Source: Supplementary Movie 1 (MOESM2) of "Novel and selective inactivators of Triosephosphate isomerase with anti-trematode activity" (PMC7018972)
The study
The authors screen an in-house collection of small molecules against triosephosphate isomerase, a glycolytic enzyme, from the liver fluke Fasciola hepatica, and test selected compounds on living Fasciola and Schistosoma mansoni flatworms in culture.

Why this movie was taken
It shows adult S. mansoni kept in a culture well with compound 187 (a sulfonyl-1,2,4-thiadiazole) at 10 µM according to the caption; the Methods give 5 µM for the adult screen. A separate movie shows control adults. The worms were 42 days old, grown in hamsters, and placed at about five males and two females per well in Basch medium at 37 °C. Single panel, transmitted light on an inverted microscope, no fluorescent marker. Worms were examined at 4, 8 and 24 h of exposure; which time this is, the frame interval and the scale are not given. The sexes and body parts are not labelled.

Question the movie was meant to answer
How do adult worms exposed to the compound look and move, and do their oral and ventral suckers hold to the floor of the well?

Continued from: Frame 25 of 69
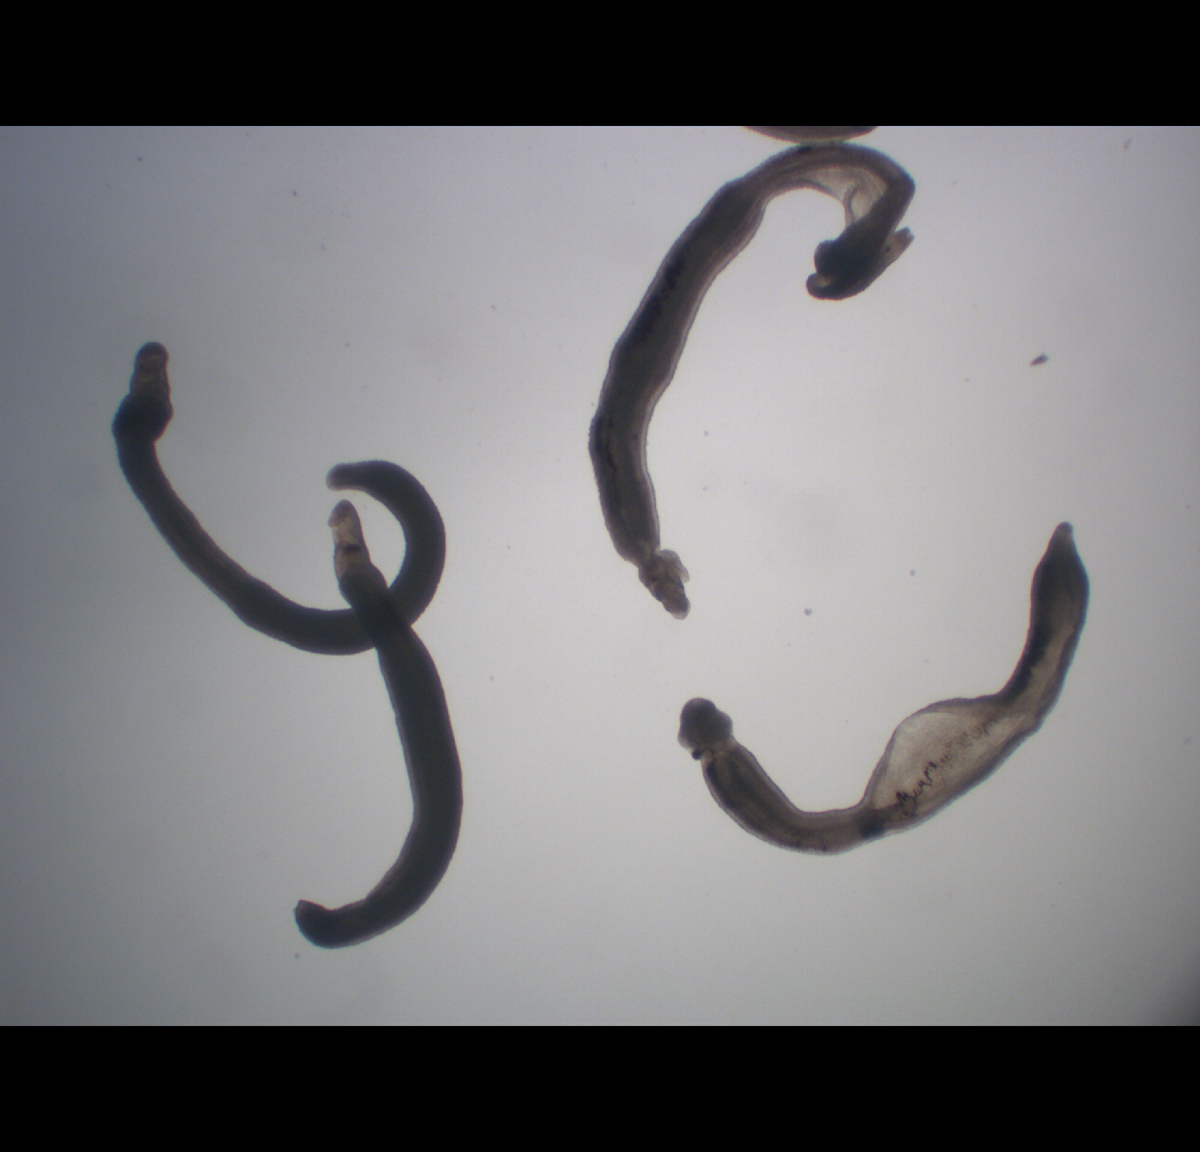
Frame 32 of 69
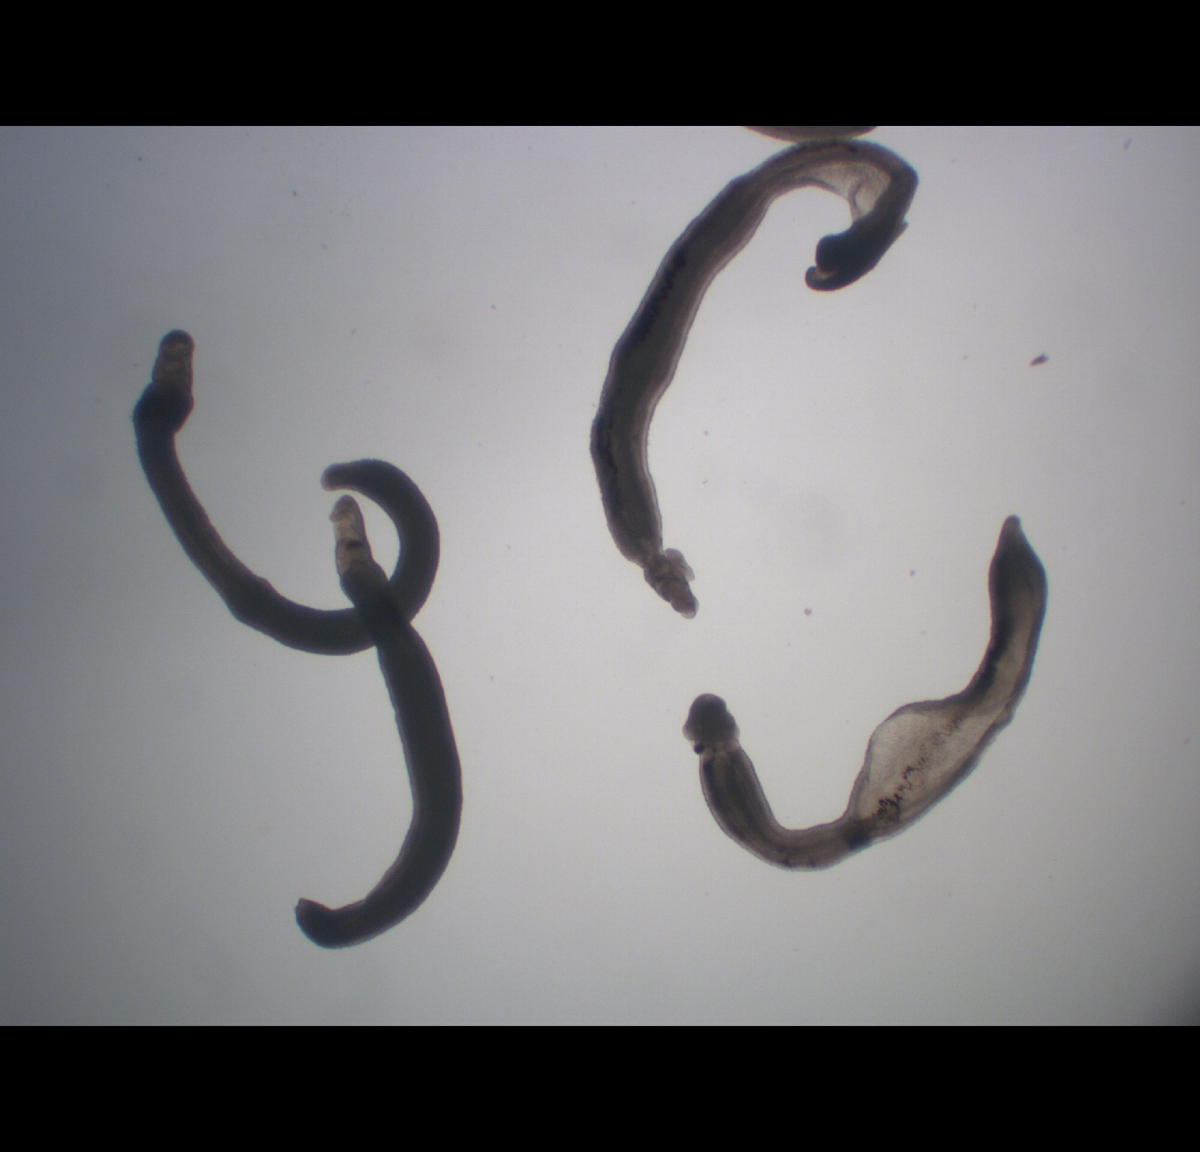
The lower partly unrolled male starts a second flexion, so its nerves and muscles can still repeat a bend-and-release cycle. Its probable tail barely moves at first, then swings inward with gathering speed while the U deepens, probably as longitudinal fibres on the inner side shorten again. The knobbed end shifts only slightly, and the constriction is carried along with the body without relaxing.

The upper male hardly changes its bend, but its folded end turns about its long axis: a pale tongue of tissue that stuck out beside the fold slides behind it until only a sliver shows, and the slit between the two dark lips at the fold's tip opens into view. The tongue is probably the tail tip doubled back or loose canal wall. Body-wall muscle can therefore twist a part as well as bend it.

The rolled male with the curled rear now involves its trunk: after the earlier forebody extension, the forebody and front trunk sweep steadily sideways together toward the curled rear. A slight bulge appears mid-trunk, perhaps a local contraction. Because the front swings while the rear hardly moves, this is bending, not the trunk being pulled toward a gripping sucker.

The other rolled male stays nearly still. The worms are not bending in step, and movement persists without progress.

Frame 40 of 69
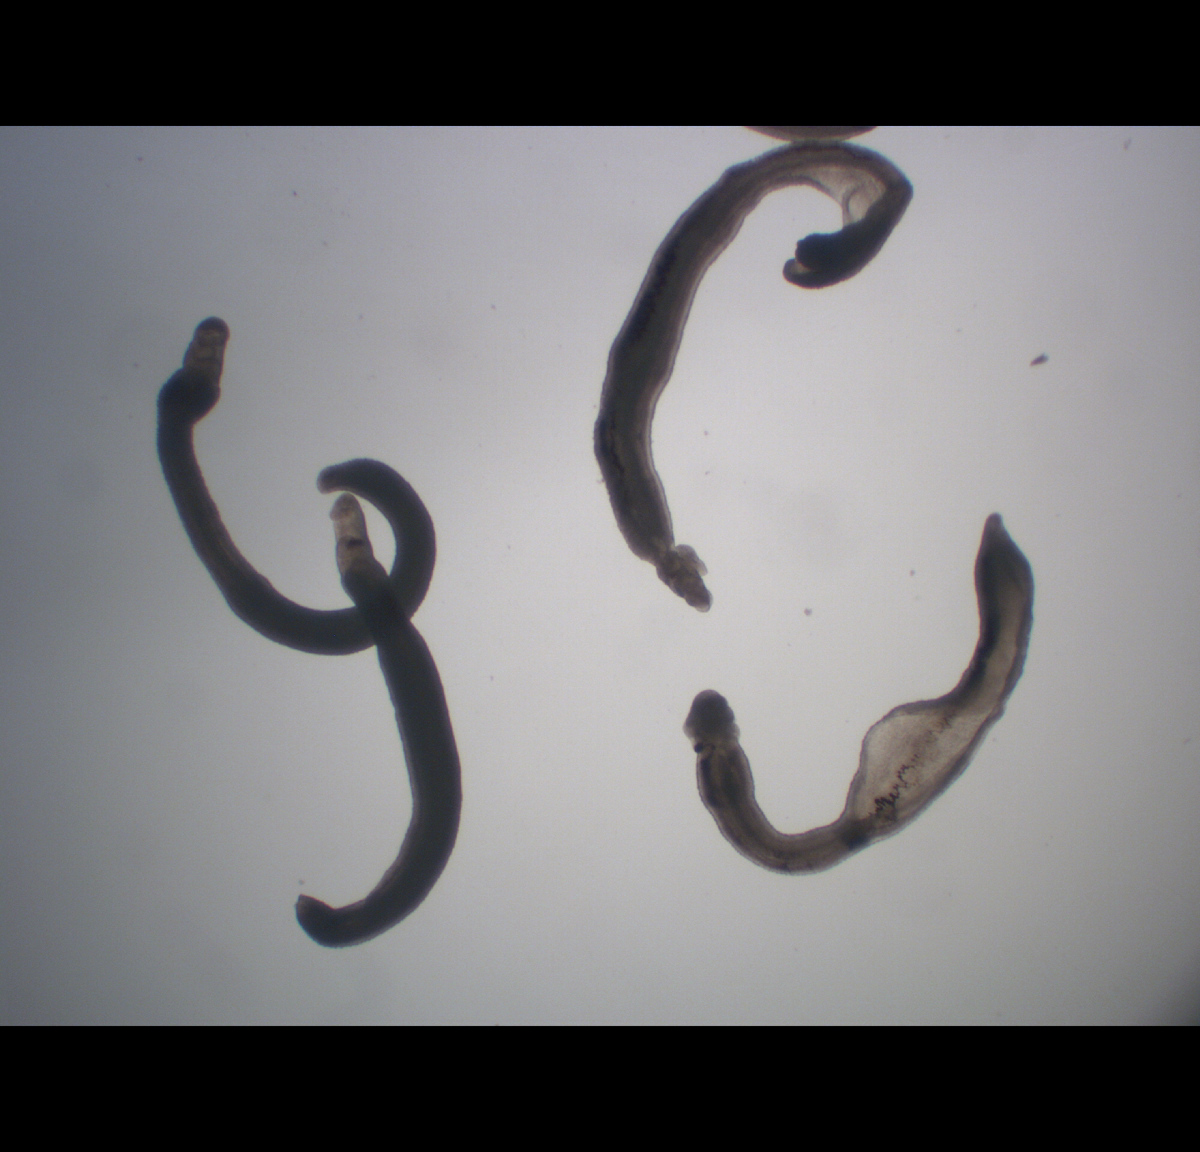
The upper partly unrolled male now starts a second flexion as the lower one finishes its own, so each worm bends on its own timing. In the upper male, the folded end moves steadily inward and the lumpy end follows, gathering speed. Longitudinal muscle is probably shortening along the inner side again, and the stroke reaches both ends. The last of the pale tongue beside the fold disappears behind it, so the twist of that end is held while the bend resumes.

In the lower male, the probable tail swings in early, then stops and holds without reopening. The inner fibres probably sustain tension, though slack balance between opposing muscles could look the same. The constriction persists.

The rolled male with the curled rear keeps sweeping its forebody and front trunk toward that rear, whose own curl hardly changes. Its mid-trunk bulge becomes less distinct, as expected of a passing contraction rather than lasting damage. The front end travels freely through this arc, so its suckers are unlikely to be holding the floor. The other rolled male is almost motionless, and no worm crawls.

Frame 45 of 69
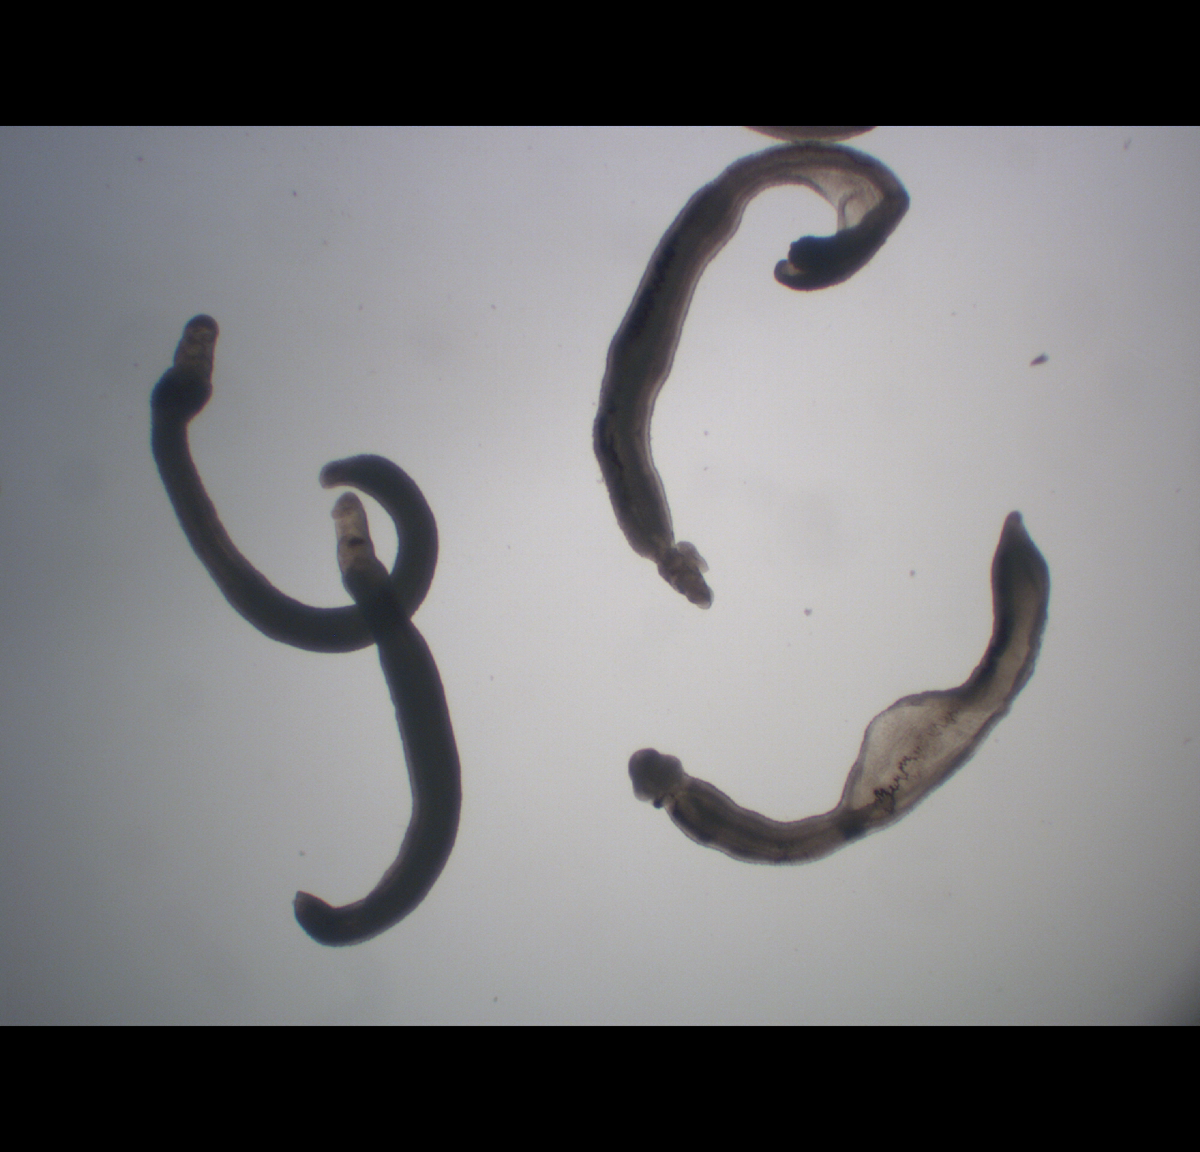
The lower partly unrolled male releases the flexion it had been holding, mainly by swinging its knobbed end, which had stayed almost still until now. That end starts slowly, sweeps outward fast, then slows, while the body between it and the constriction straightens and the probable tail edges outward by much less. Inner longitudinal fibres near the knob probably relax as opposing fibres or recoil open the curve. The wide free sweep makes sucker anchorage there now very unlikely, if this is the front end. The constriction stays tight, and most of the opening occurs on its knobbed side, so muscle on the two sides can act unequally.

The upper male completes its second flexion: both ends move inward briefly, then return, ending near where they began. The rolled male with the curled rear reverses its sweep, with its forebody drifting slowly away from that rear. The other rolled male is nearly still. Bending remains reversible, but no worm grips or advances.

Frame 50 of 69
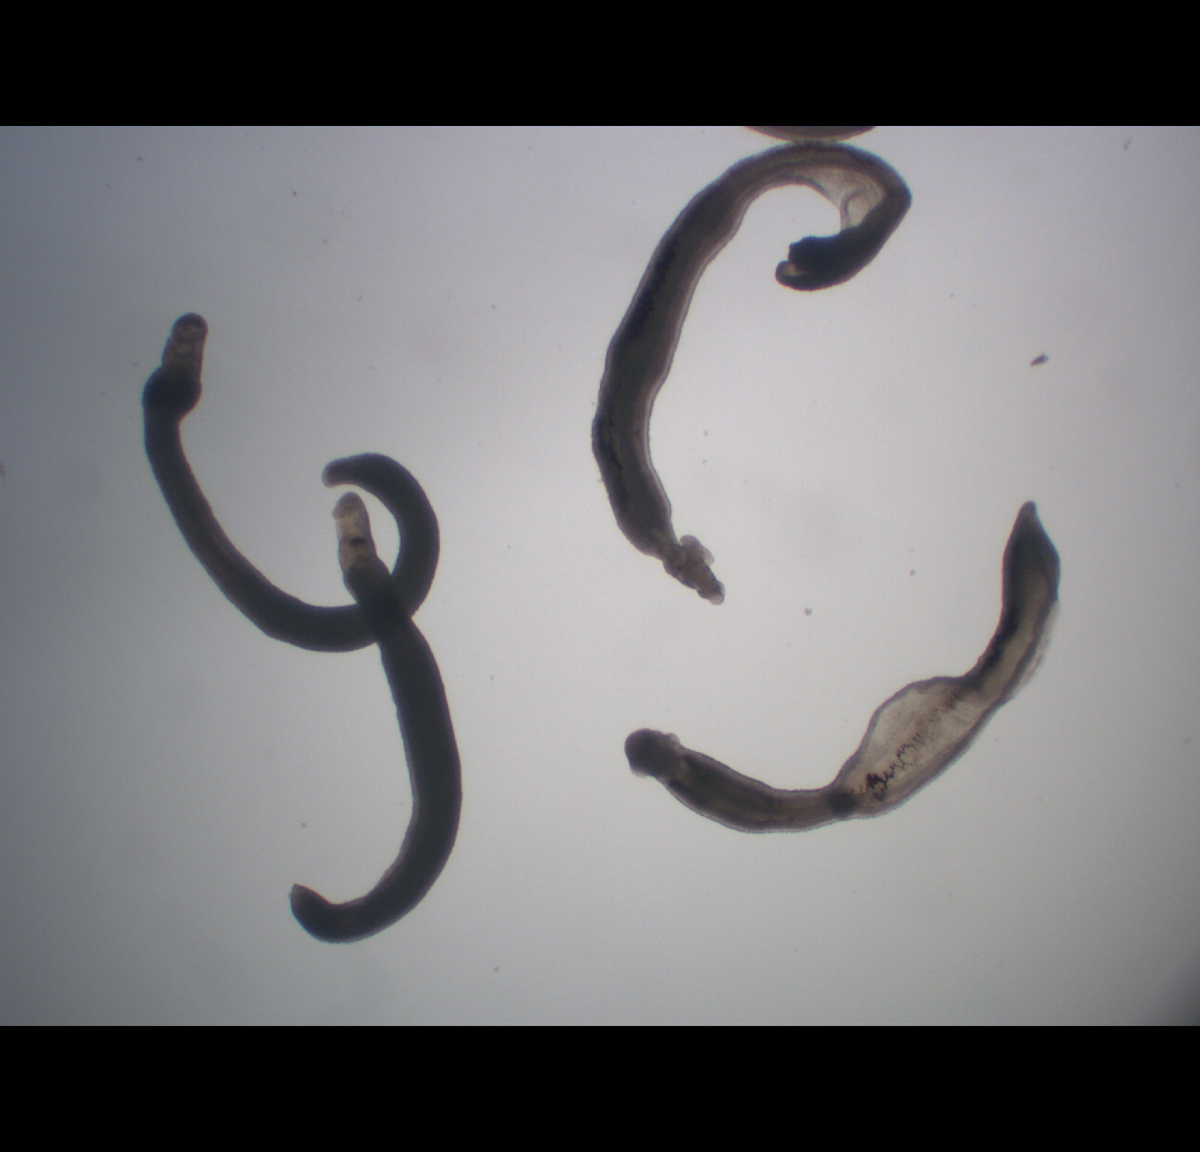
The lower partly unrolled male carries its release through to the tail side of the constriction, showing that relaxation is spread unevenly along the body. Its probable tail swings outward first and then nearly stops. The floor of the U keeps lifting as the curve flattens, and the knobbed end is lifted with it mostly later on. The constriction rises too without relaxing. A thin, translucent rim emerges late along the outer edge near the tail, probably a fold of the gynecophoric body wall coming into view as the body rolls or unrolls; tegument loosening is a less supported alternative. Nearly the whole worm shifts slightly, but without a fixed front end this looks like rolling or recoil, not crawling.

The upper male's lumpy end rests, then drifts slightly inward while its folded end hardly moves, perhaps starting another, more local flexion. The rolled male with the curled rear continues its slow return sweep, with forebody and front trunk moving together. The other rolled male barely stirs. No sucker-led pull is visible.

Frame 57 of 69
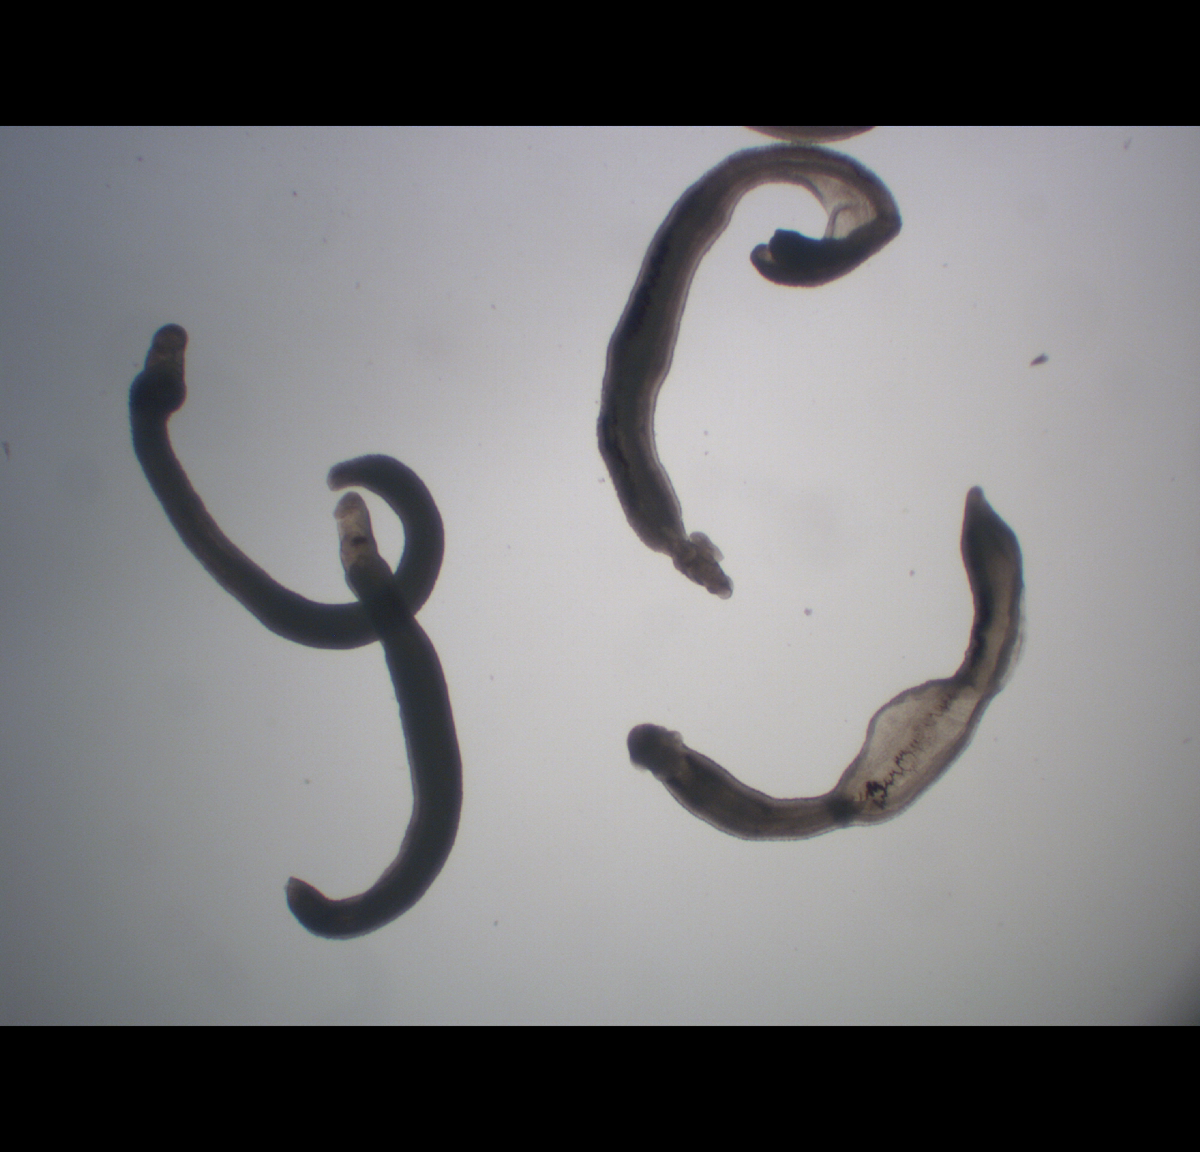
The lower partly unrolled male begins a third flexion, confined to the tail side of its constriction, so its motor system can still drive one segment at a time. Its probable tail swings inward quickly at first, then slows and nearly stops. The thin, opened region turns only slightly, so the body hinges mainly toward that region's tail-side border, probably where longitudinal fibres shorten along the inner edge. The knobbed end hardly moves, but its earlier free sweep makes rest likelier than grip. The translucent rim persists without obvious spread, fitting a body-wall fold better than progressive tegument loosening.

The upper male rests, then flexes late: its folded end and lumpy end both move inward, mostly in the last step, clarifying the slight drift noted before. The rolled male with the curled rear continues its forebody's return sweep, a little faster later on, and the forebody shortens again as it swings, so the longitudinal muscle there can still contract repeatedly; the other barely moves. Repeated, unsynchronised contraction remains possible, still without visible attachment or crawling.

